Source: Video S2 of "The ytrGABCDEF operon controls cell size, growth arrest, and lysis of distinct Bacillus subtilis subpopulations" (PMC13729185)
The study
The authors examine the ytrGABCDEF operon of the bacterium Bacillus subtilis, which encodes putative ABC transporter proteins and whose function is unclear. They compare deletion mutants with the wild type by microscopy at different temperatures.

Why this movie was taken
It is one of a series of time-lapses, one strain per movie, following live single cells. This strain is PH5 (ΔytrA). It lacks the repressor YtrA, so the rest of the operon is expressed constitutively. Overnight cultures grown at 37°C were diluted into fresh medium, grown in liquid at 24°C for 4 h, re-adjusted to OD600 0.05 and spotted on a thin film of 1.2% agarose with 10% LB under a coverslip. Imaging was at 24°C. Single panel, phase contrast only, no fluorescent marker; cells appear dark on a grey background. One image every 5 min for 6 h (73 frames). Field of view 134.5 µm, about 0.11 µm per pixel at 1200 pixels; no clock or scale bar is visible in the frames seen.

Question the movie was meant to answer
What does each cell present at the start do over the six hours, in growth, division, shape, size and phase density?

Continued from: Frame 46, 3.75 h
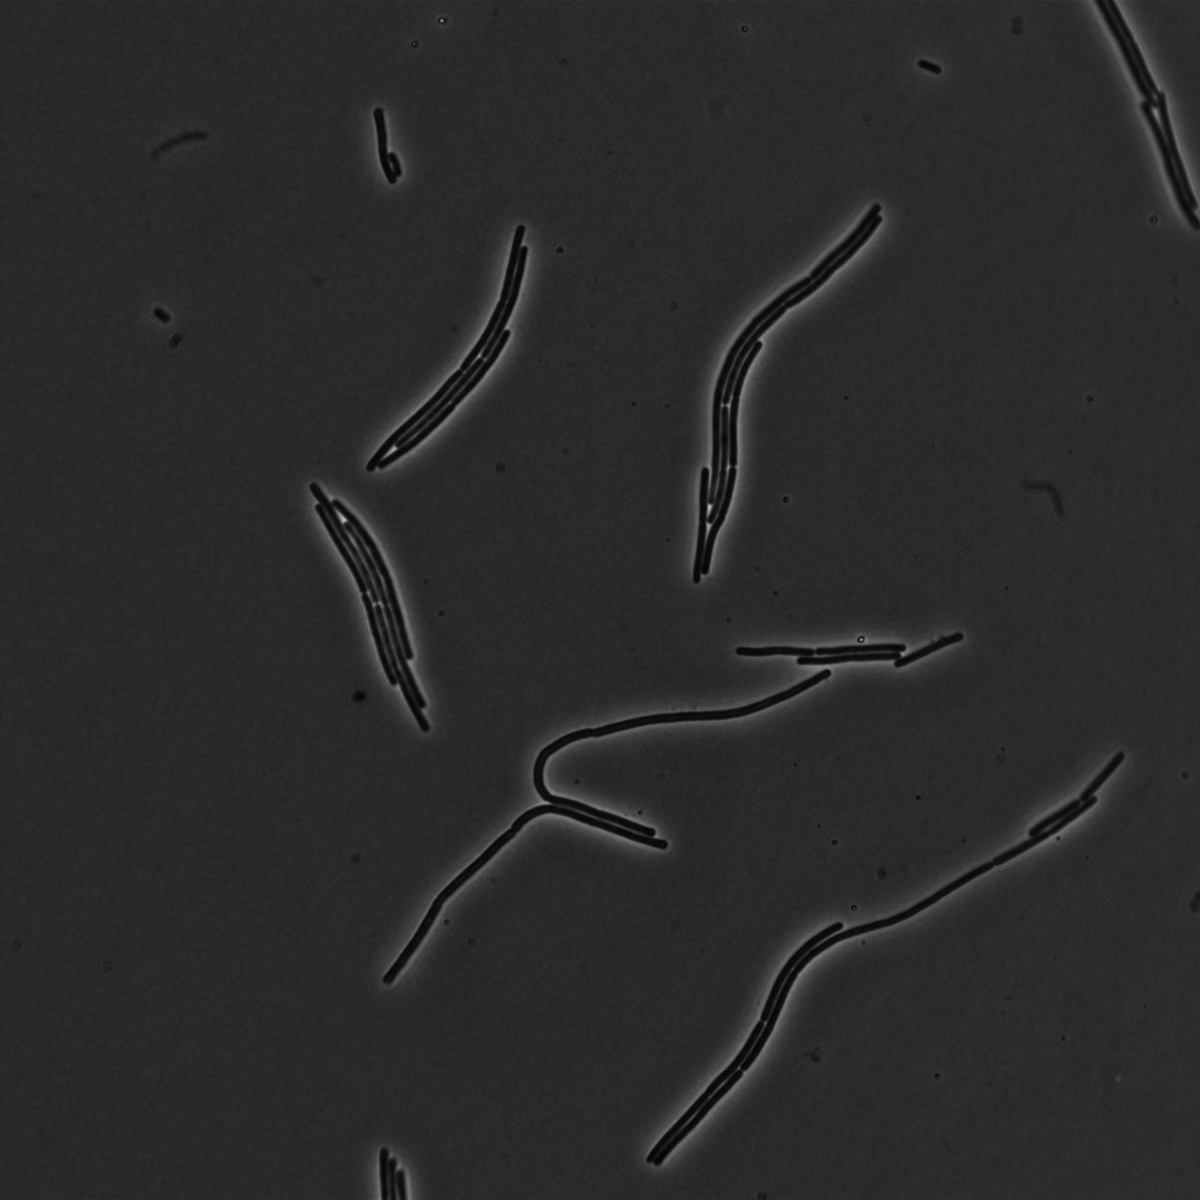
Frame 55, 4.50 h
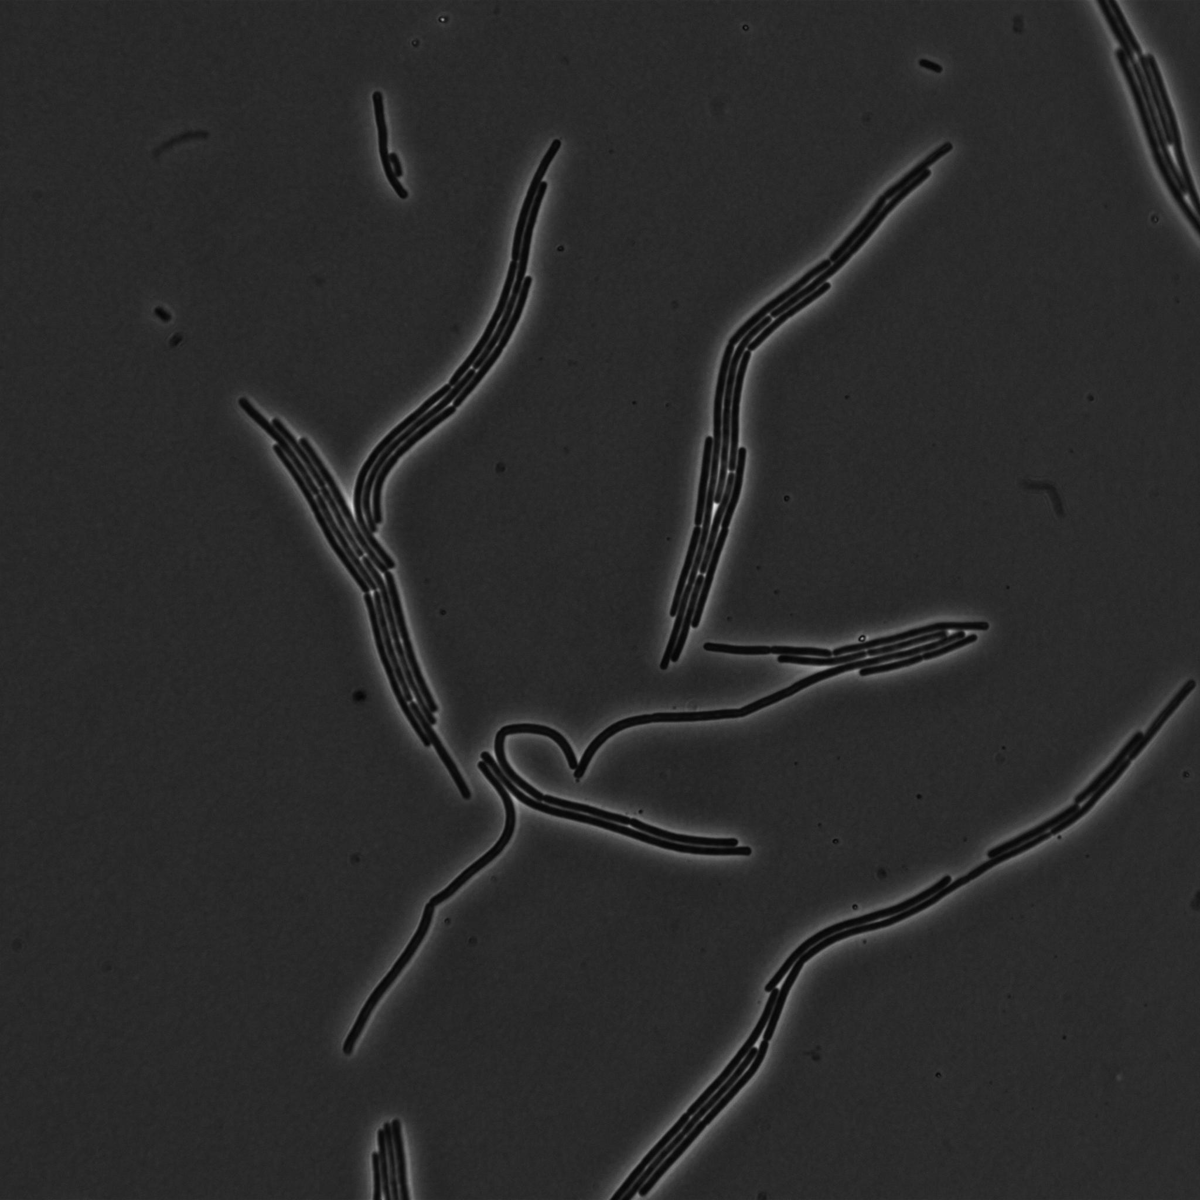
The growing cells now run into one another, and neighbours redirect their growth without any sign that it stops. The upper-left chain reaches the adjacent cluster at about 4.0 h. Its leading tip then bends and slides along the cluster's flank, as expected when turgid rods keep pushing and the wall flexes before growth stalls.

The two halves of the former hinged chain lengthened about 1.55- and 1.75-fold, a doubling time of roughly 55 to 70 min. The lower half's bend gave way between 4.0 and 4.17 h, and its new poles now overlap. In the upper half, whose far end has met the horizontal cluster, a slight kink deepened from 4.0 h into a sharp V. Compression is probably folding it at a septum; whether that link is cut is unclear. So these long halves are still cleaving, only late.

The small doublet's longer arm grew about 1.45-fold, passing its non-growing sister. The lysed rod and shortest bodies are unchanged, and no growing cell has paled.

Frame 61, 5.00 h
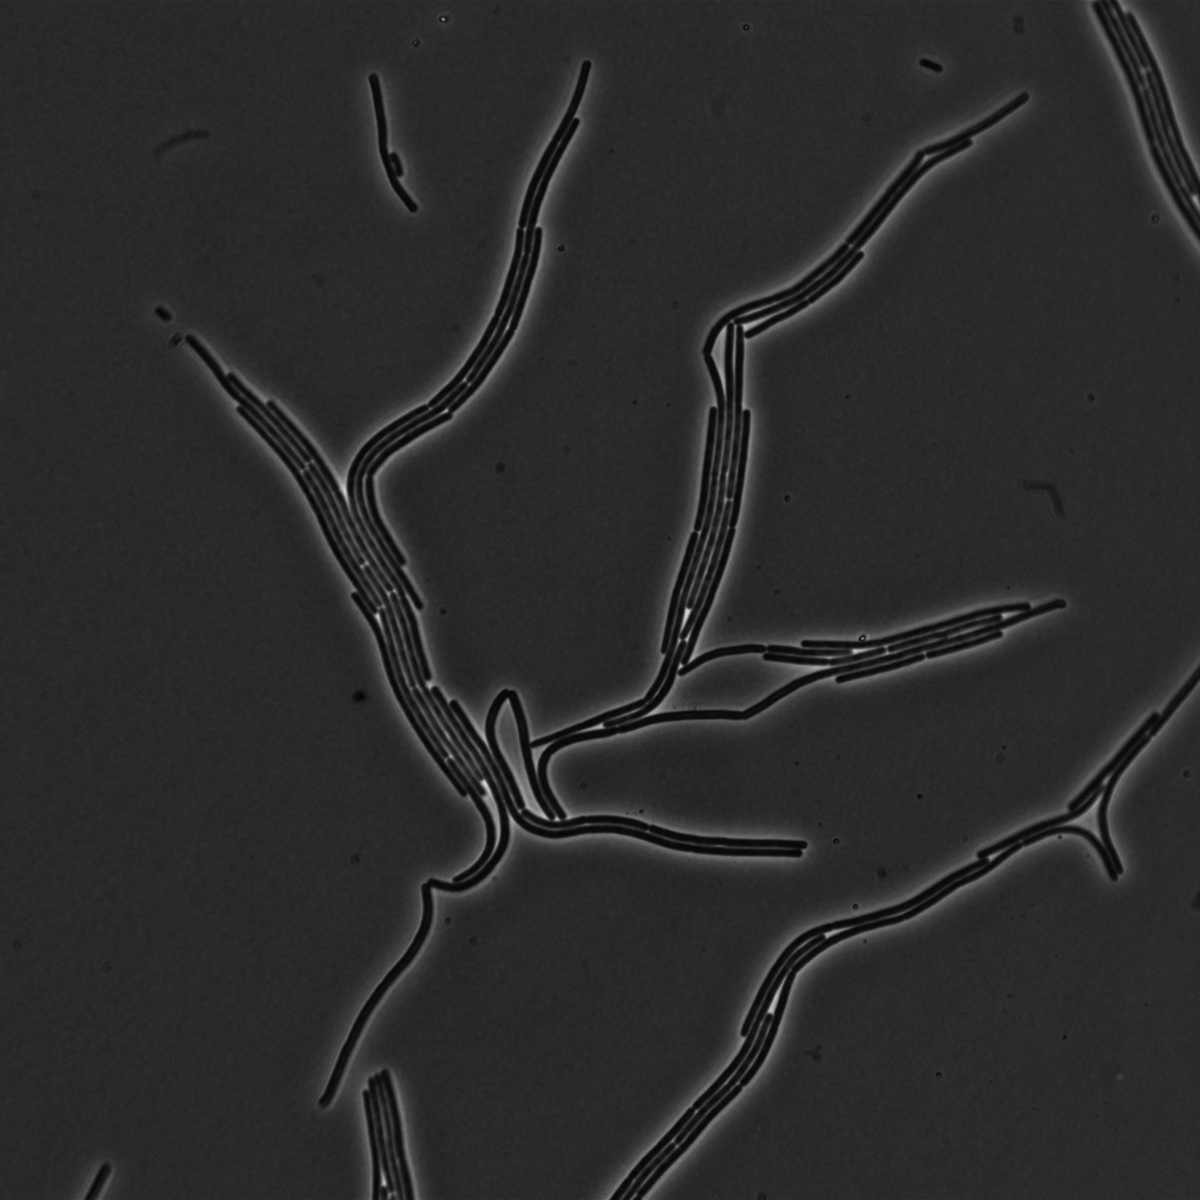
Growth now deforms the microcolonies as much as it enlarges them, because these cells keep inserting wall at the same pace while neighbours and agarose hold their chains. The terminal arm of the former hinged chain's lower half lengthened about 1.4-fold in 30 min, and the doublet's growing arm about 1.3-fold, so doubling still takes roughly 60 to 75 min.

Chains with free space slide; confined ones buckle. Between 4.67 and 4.83 h, tips of the upper chain, the horizontal cluster and the left cluster met neighbours, then bent along their flanks. The lower-right chain folded sideways from about 4.75 h, extruding paired arms that reached about 8 µm, probably at a septal link yielding under compression. The upper half's V was driven against its sister chain; its tips now look separate, so that link has probably been cut. In the upper chain a rod bowed out with a sharp kink.

The lysed curved rod and shortest bodies are unchanged, and even strongly bent cells stay dark, so their walls tolerate this stress without visible lysis.

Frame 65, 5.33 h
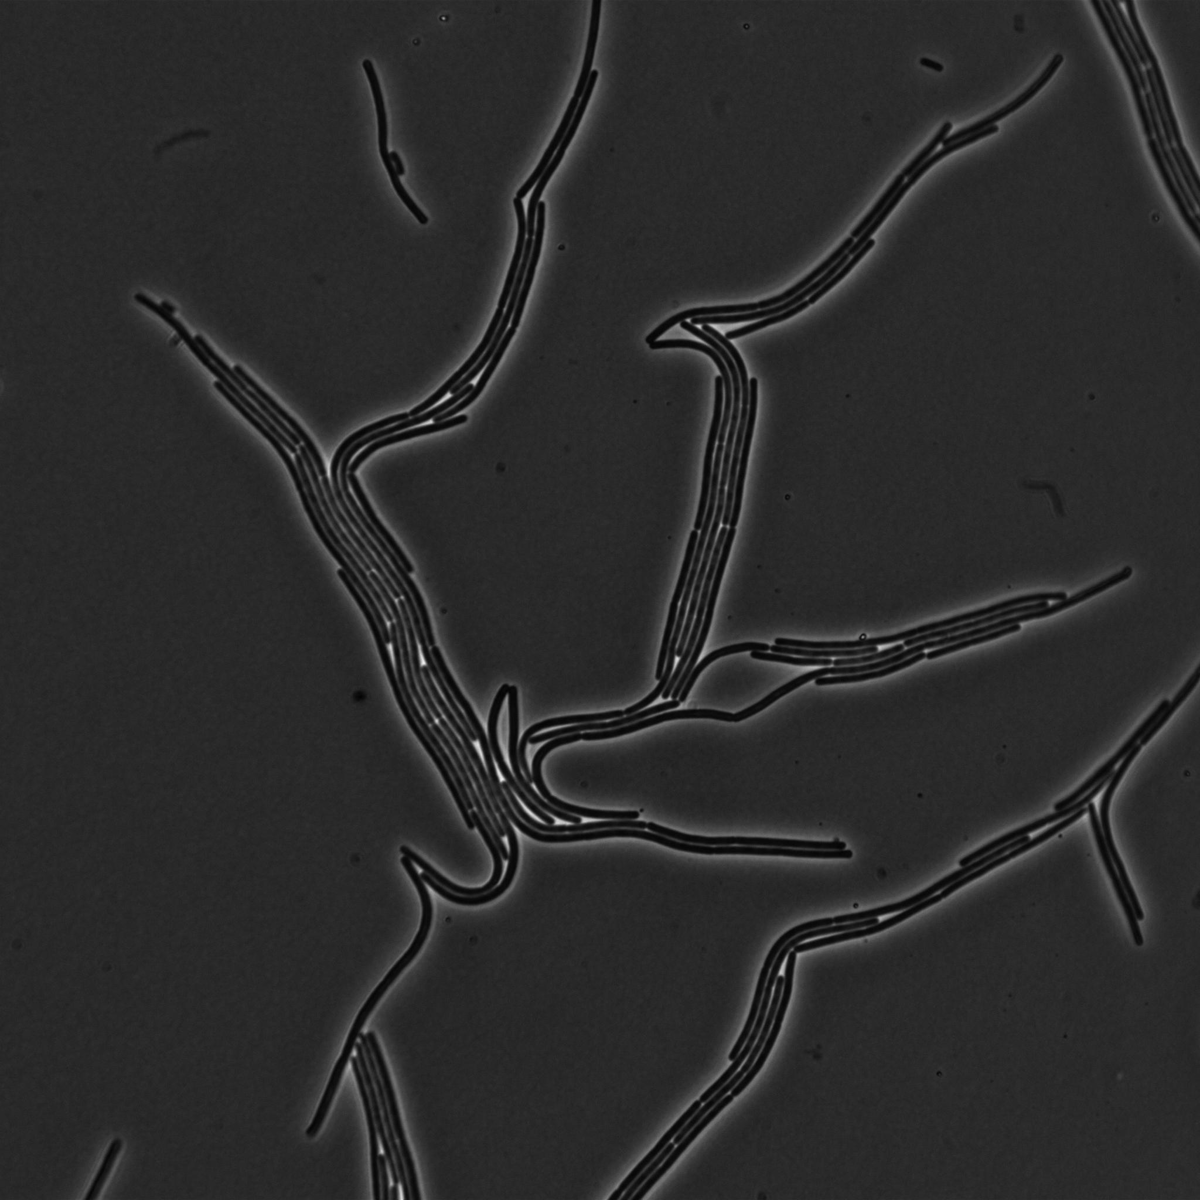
These cells are now relieving compression by link failure as well as buckling, with wall growth continuing at a similar pace. The doublet's growing cell lengthened about 1.2-fold in 20 min, doubling in roughly 75 min within measuring error.

Two strained septal links gave way between 5.25 and 5.33 h, one in the upper-right chain and one at the base of the lower-right chain's extruded pair. Each freed pole sprang out of line and its cell straightened, so much of the bending was elastic strain rather than permanently remodelled wall. That pair had doubled to about 16 µm, and its tips are now offset, so it has probably separated there too.

Where links still hold, growth extrudes folds: the bowed rod in the central upper chain is now a sideways V, about 7 µm further out. In the former hinged chain, a freed tip slid about 9 µm along its neighbour.

The left cluster's leading cell grew past a short body that remains inert. No growing cell has paled, even when sharply bent.

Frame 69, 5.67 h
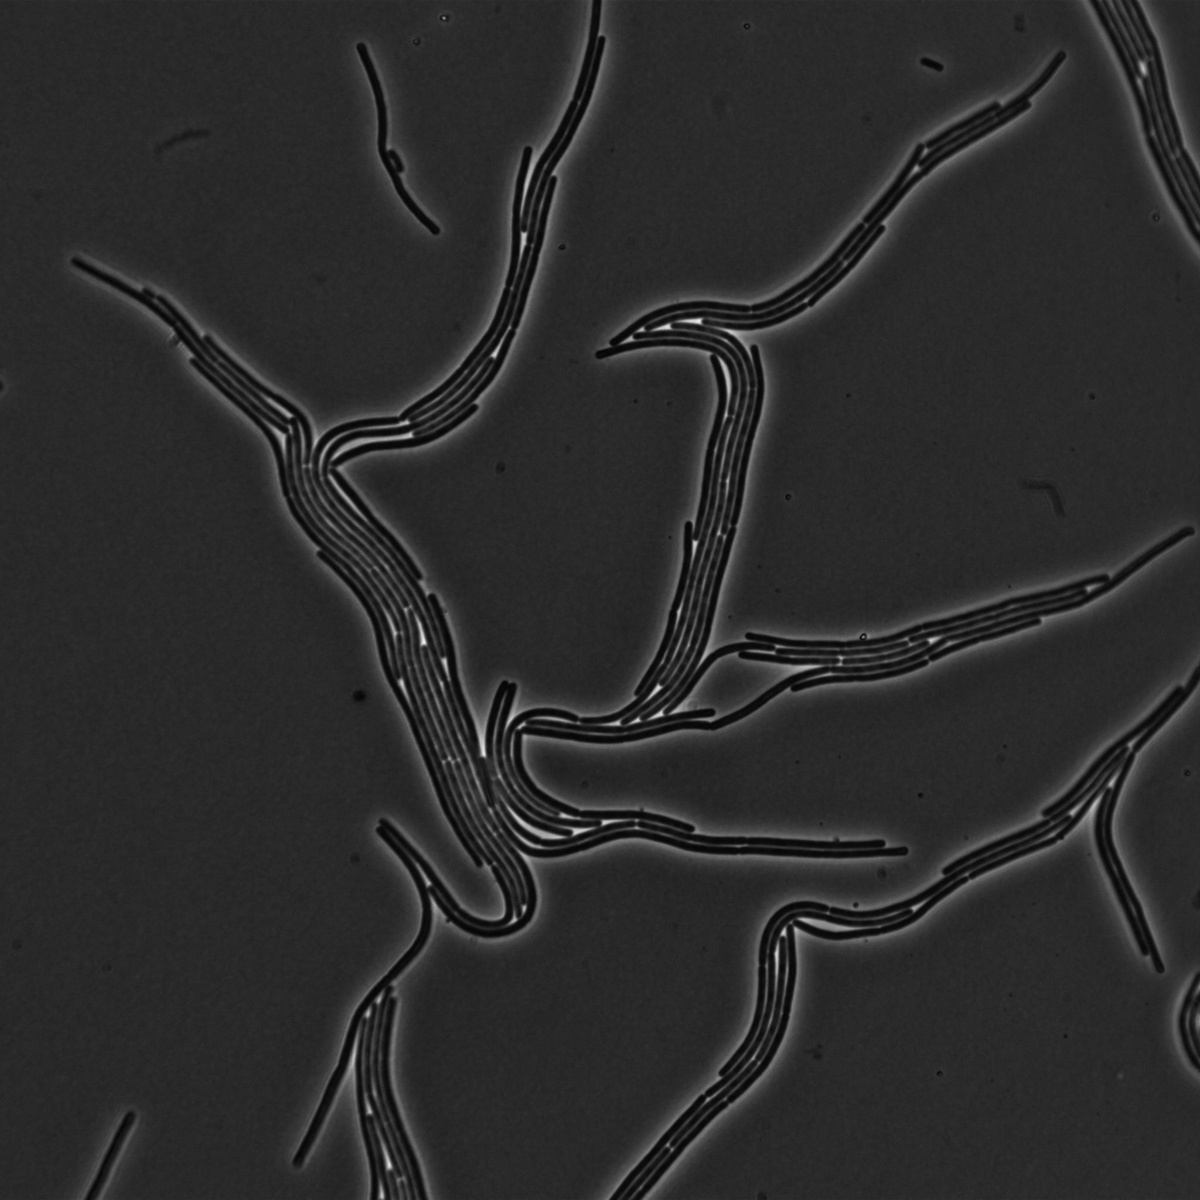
Cutting between daughters now relieves compression at several places in these colonies, as growth keeps supplying the push. In the upper chain the kinked link gave way between 5.33 and 5.50 h, and its freed pole has slid several micrometres along its neighbour. The central chain's sideways V moved about 5 µm outward. Its tips became offset by about 5.58 h, so that septum has probably been cut too. Freed poles first splay, then often settle back: the upper-right chain's pole realigned by 5.58 h, and one on the left cluster's flank by 5.67 h.

Where the upper chain presses on the left cluster, the bundle has not come apart but bends into an S.

The doublet's growing lineage, now about 23 µm and probably an uncut chain, lengthened about 1.2-fold, doubling in roughly 75 min. That is the pace it has held since about 4.1 h, so with free space around it there is no sign of slowing. Bundled cells look greyer probably because neighbours' halos overlap. No growing cell has visibly lysed. The lysed rod is unchanged, and the short body beside the left cluster is pushed along by it without growing.

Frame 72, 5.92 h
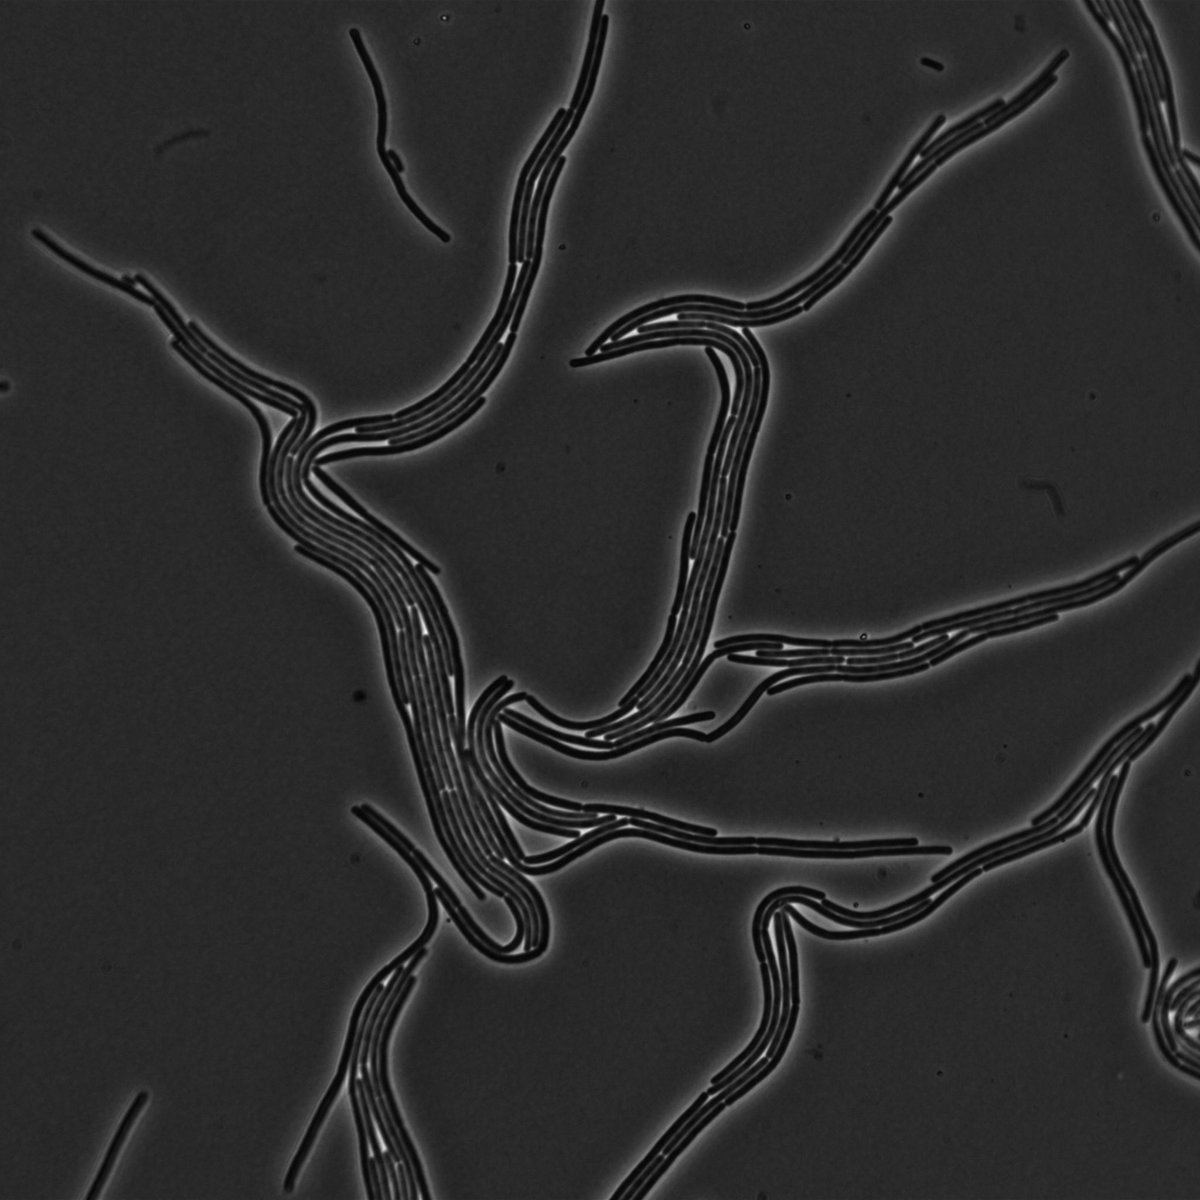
Growth still outpaces the room these chains have, so cells go on buckling where links hold and sliding where they have been cut. The left cluster's free tip advanced about 5 µm in 15 min, while its S-bend tightened and the U-fold at its other end moved outward. Along the flank, two facing poles slipped past each other between 5.75 and 5.83 h, and one cell now splays outward. The central chain's lower end has slid along the former hinged chain and turns with it against this bundle. There, a smooth arch became a sharp corner at a notch by 5.92 h, probably a septum hinging. In the upper-right chain another freed pole has sprung out of line.

The doublet's growing lineage lengthened about 1.15-fold, again doubling in roughly 75 min, so its growth is steady.

No growing cell has visibly lysed; the lysed rod is unchanged and the short bodies have not grown. Thus constitutive *ytr* expression permits sustained growth and division at 24°C, though whether it changes rate or chaining cannot be told from this strain alone.

